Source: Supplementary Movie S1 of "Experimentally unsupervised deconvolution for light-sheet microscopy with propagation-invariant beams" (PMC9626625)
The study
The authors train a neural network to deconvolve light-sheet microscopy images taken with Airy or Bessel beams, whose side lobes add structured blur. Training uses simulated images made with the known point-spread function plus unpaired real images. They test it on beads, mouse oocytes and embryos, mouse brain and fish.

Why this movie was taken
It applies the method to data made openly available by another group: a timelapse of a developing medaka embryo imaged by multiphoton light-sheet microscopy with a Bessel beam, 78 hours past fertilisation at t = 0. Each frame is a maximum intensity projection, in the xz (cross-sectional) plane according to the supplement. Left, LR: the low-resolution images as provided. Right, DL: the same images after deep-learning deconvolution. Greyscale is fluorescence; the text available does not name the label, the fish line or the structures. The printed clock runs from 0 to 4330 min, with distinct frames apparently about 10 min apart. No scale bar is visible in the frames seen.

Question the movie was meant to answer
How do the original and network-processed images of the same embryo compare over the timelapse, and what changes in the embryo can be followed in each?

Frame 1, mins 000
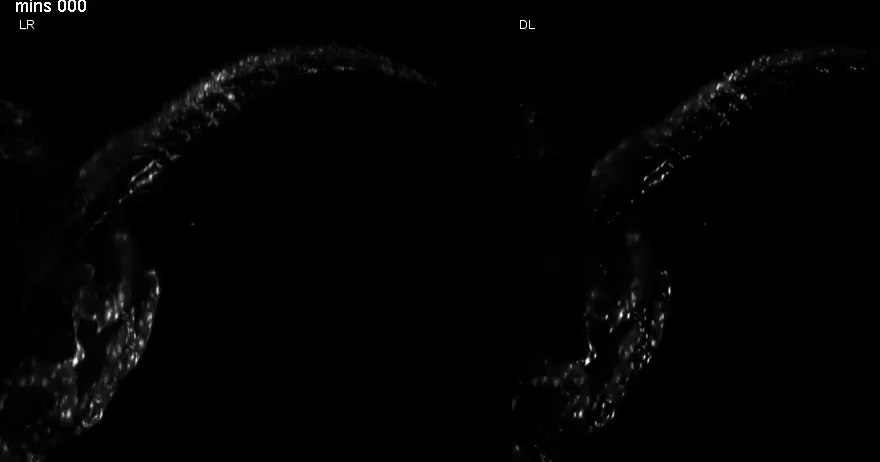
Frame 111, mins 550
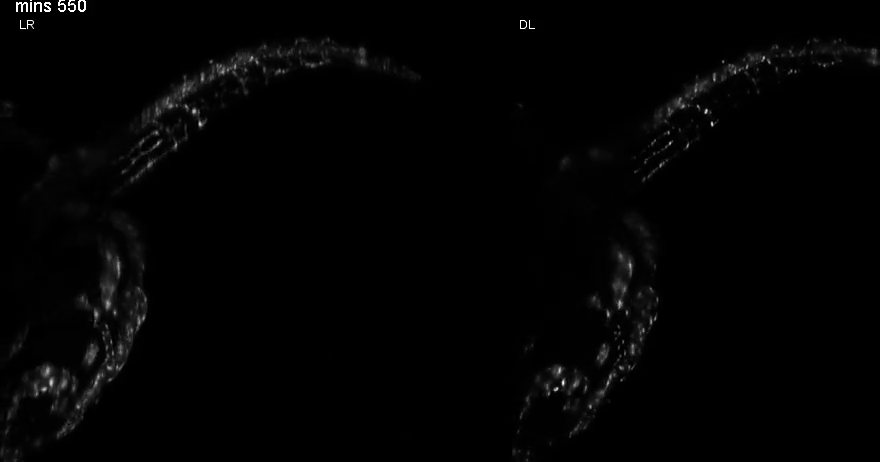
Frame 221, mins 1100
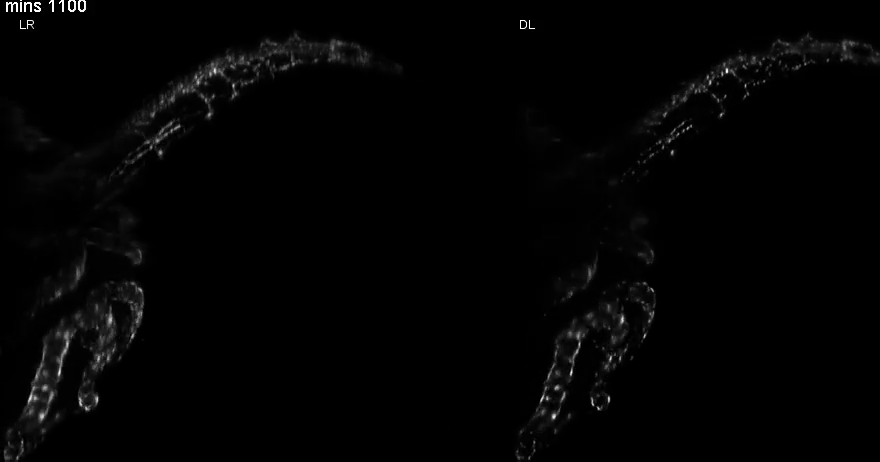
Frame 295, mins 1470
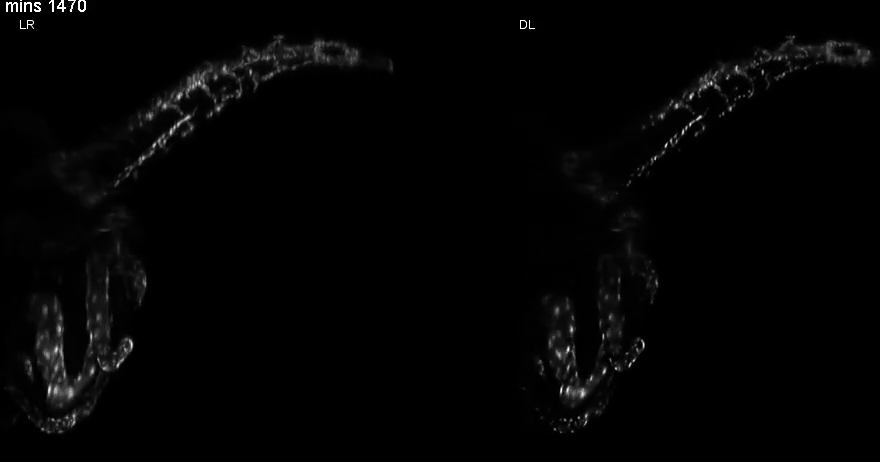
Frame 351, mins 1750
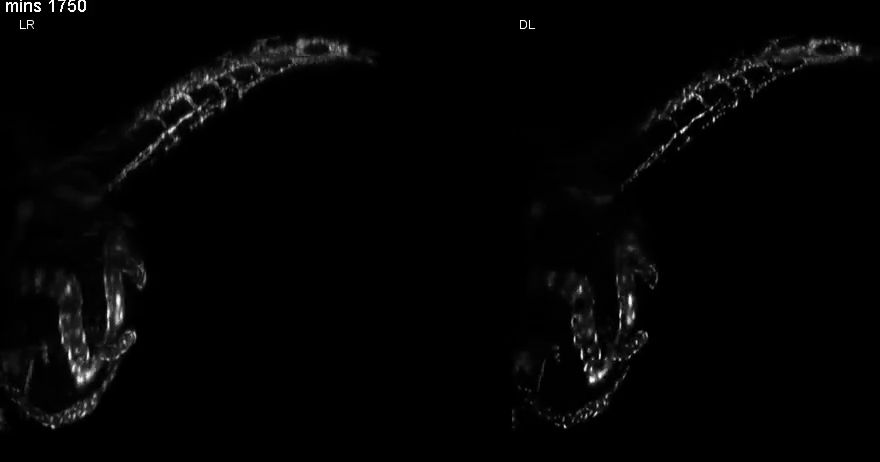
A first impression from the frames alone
The labelled strand extends tailward past existing rungs for about two days. Seen: short beaded strands at the trunk base lengthen, pass successive rungs and reach the terminal loop by about 2990-3080 min. The rungs keep their order while the whole trunk drifts the opposite way. Inference: cells migrate in a chain or a vessel grows along a pre-existing ladder, which rotation alone does not explain well. Switch-on of the reporter in cells already in place would look similar and is not excluded.

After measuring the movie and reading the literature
Future lymph vessel grows tailward along medaka trunk
In one medaka embryo, a labelled strand that probably becomes a lymph vessel extends tailward past fixed cross-branches at about 15-18 µm per hour, as the group that recorded the data had already described.

A labelled strand on the concave side of the medaka trunk lengthens tailward, passing the cross-branches of a labelled ladder. The first reader proposed chain migration or vessel growth, and left reporter switch-on open.

The evidence against a simple migration story comes first. Most beads in the strand do not clearly move: 52 of 82 tracks near the front fail the tailward threshold, only 2 of 20 move after frame 340, and a stricter tracker found 1 of 17. Bead speeds are well below the front speed. Whether beads are single cells, and whether they migrate or the vessel elongates, cannot be tested in these projections.

The extension itself is solid. In a frame registered to the rungs, the front passes five of five rungs between about 880 and 2220 min. The speed is 17.9 µm/h with guided picks and 14.9 µm/h unguided, the two disagreeing mainly before frame 200. A thin tip can be seen crossing a dark gap between standing rungs. It is in the raw panel, and Movie S2, the same embryo from an orthogonal direction, shows it too.

Some real movement is also shown. Thirty of 82 tracks near the front go tailward faster than 5 µm/h, against 5 of 103 ahead of it and 2 of 29 in a simulated switch-on wave; a simulated moving strand gave 60 of 62. So switch-on alone is unlikely, particularly before frame 260 (22 of 41 tracks), while later it may contribute. The strand appears to extend by a mixture of moving cells and something else: stretching, added cells or new expression.

The last stretch is different. From about 2340 min the front meets a chain that already links the rung tips, and a small step stays at the junction. The strand reaching the loop is partly a join.

The source paper does not report this. Fig. S12 shows the strand in stills at 25 and 50 h, only to compare resolution; Fig. 7 shows beads and zebrafish. But the group that made the data did report it. Takanezawa et al. 2021 name the line FLT4-EGFP, a lymphatic endothelial reporter, and state that dorsal lymphatic cells migrate posteriorly and connect intersegmental lymphatics, while the most posterior part forms by sprouts that join. That matches both parts of this movie. Equating our strand with that vessel is inference from position and timing.

The finding is real, from one embryo, and already known. A speed estimate and a partial test against switch-on are all that is added.

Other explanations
1. Pure sequential reporter switch-on (about 8%). For: 52 of 82 tracks are not tailward beyond 5 µm/h; the strict tracker gives 1 of 17; only 2 of 20 move after frame 340. Against: 30 of 82 tailward against 2 of 29 in the switch-on simulation, and a tapered tip that grows across a dark gap. As a contributor, especially late, it is not excluded.

2. Vessel elongation or cell division instead of migration (not separable here). For: beads slower than the front. Against: nothing decisive. Needs 3D single-cell tracks.

3. Rotation, posture or foreshortening (about 3%). For: drift and posture flips. Against: rungs nearly still in the registered frame; two orthogonal projections agree.

4. Network or display artefact (under 1%). Against: present in the raw LR panel.

5. Not lymphatic (about 5%). For: FLT4-EGFP also marks some venous endothelium. Against: timing and course match the described dorsal lymphatic.

6. Local sprouting from rungs for the whole strand. Unlikely in the anterior part, likely for the last part.

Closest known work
Nearest: PMC8137944 (Takanezawa 2021, origin of the data; opened). Same: FLT4-EGFP medaka from about 80 to 160 hpf; dorsal lymphatic cells migrate posteriorly and connect intersegmental lymphatics; Fig. 7b marks the migration front; in the most posterior part cells sprout from intersegmental lymphatics and join; n = 2 embryos. Different: the passages I read give no front speed and no switch-on test. I could not view its figure.

PMC10298976 (opened): same line, marks lymphatic and some venous endothelium; no timelapse of this vessel in the passages read.

PMC9042226 (zebrafish; opened): lymphatic cells leave the horizontal myoseptum and follow arterial intersegmental vessels to form the dorsal longitudinal vessel and thoracic duct; a different route.

PMC6397306 (abstract only): model of zebrafish lymphangioblast spread. Deguchi 2012, cited in a check, was not found.

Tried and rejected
The tail-tip coordinate jumped about 30 px near frame 321, so rung registration replaced it. Hand-guided front picks were checked with an unguided finder, which locked on other structures early. The strict 1D bead tracker found too few tracks in the moving control (10 tracks) to be a fair test; its adverse 1 of 17 is reported and a 2D tracker was run instead. My earlier wording that about half of the movement estimates are tailward rested on overlapping windows; track counts (30 of 82) now carry the claim.

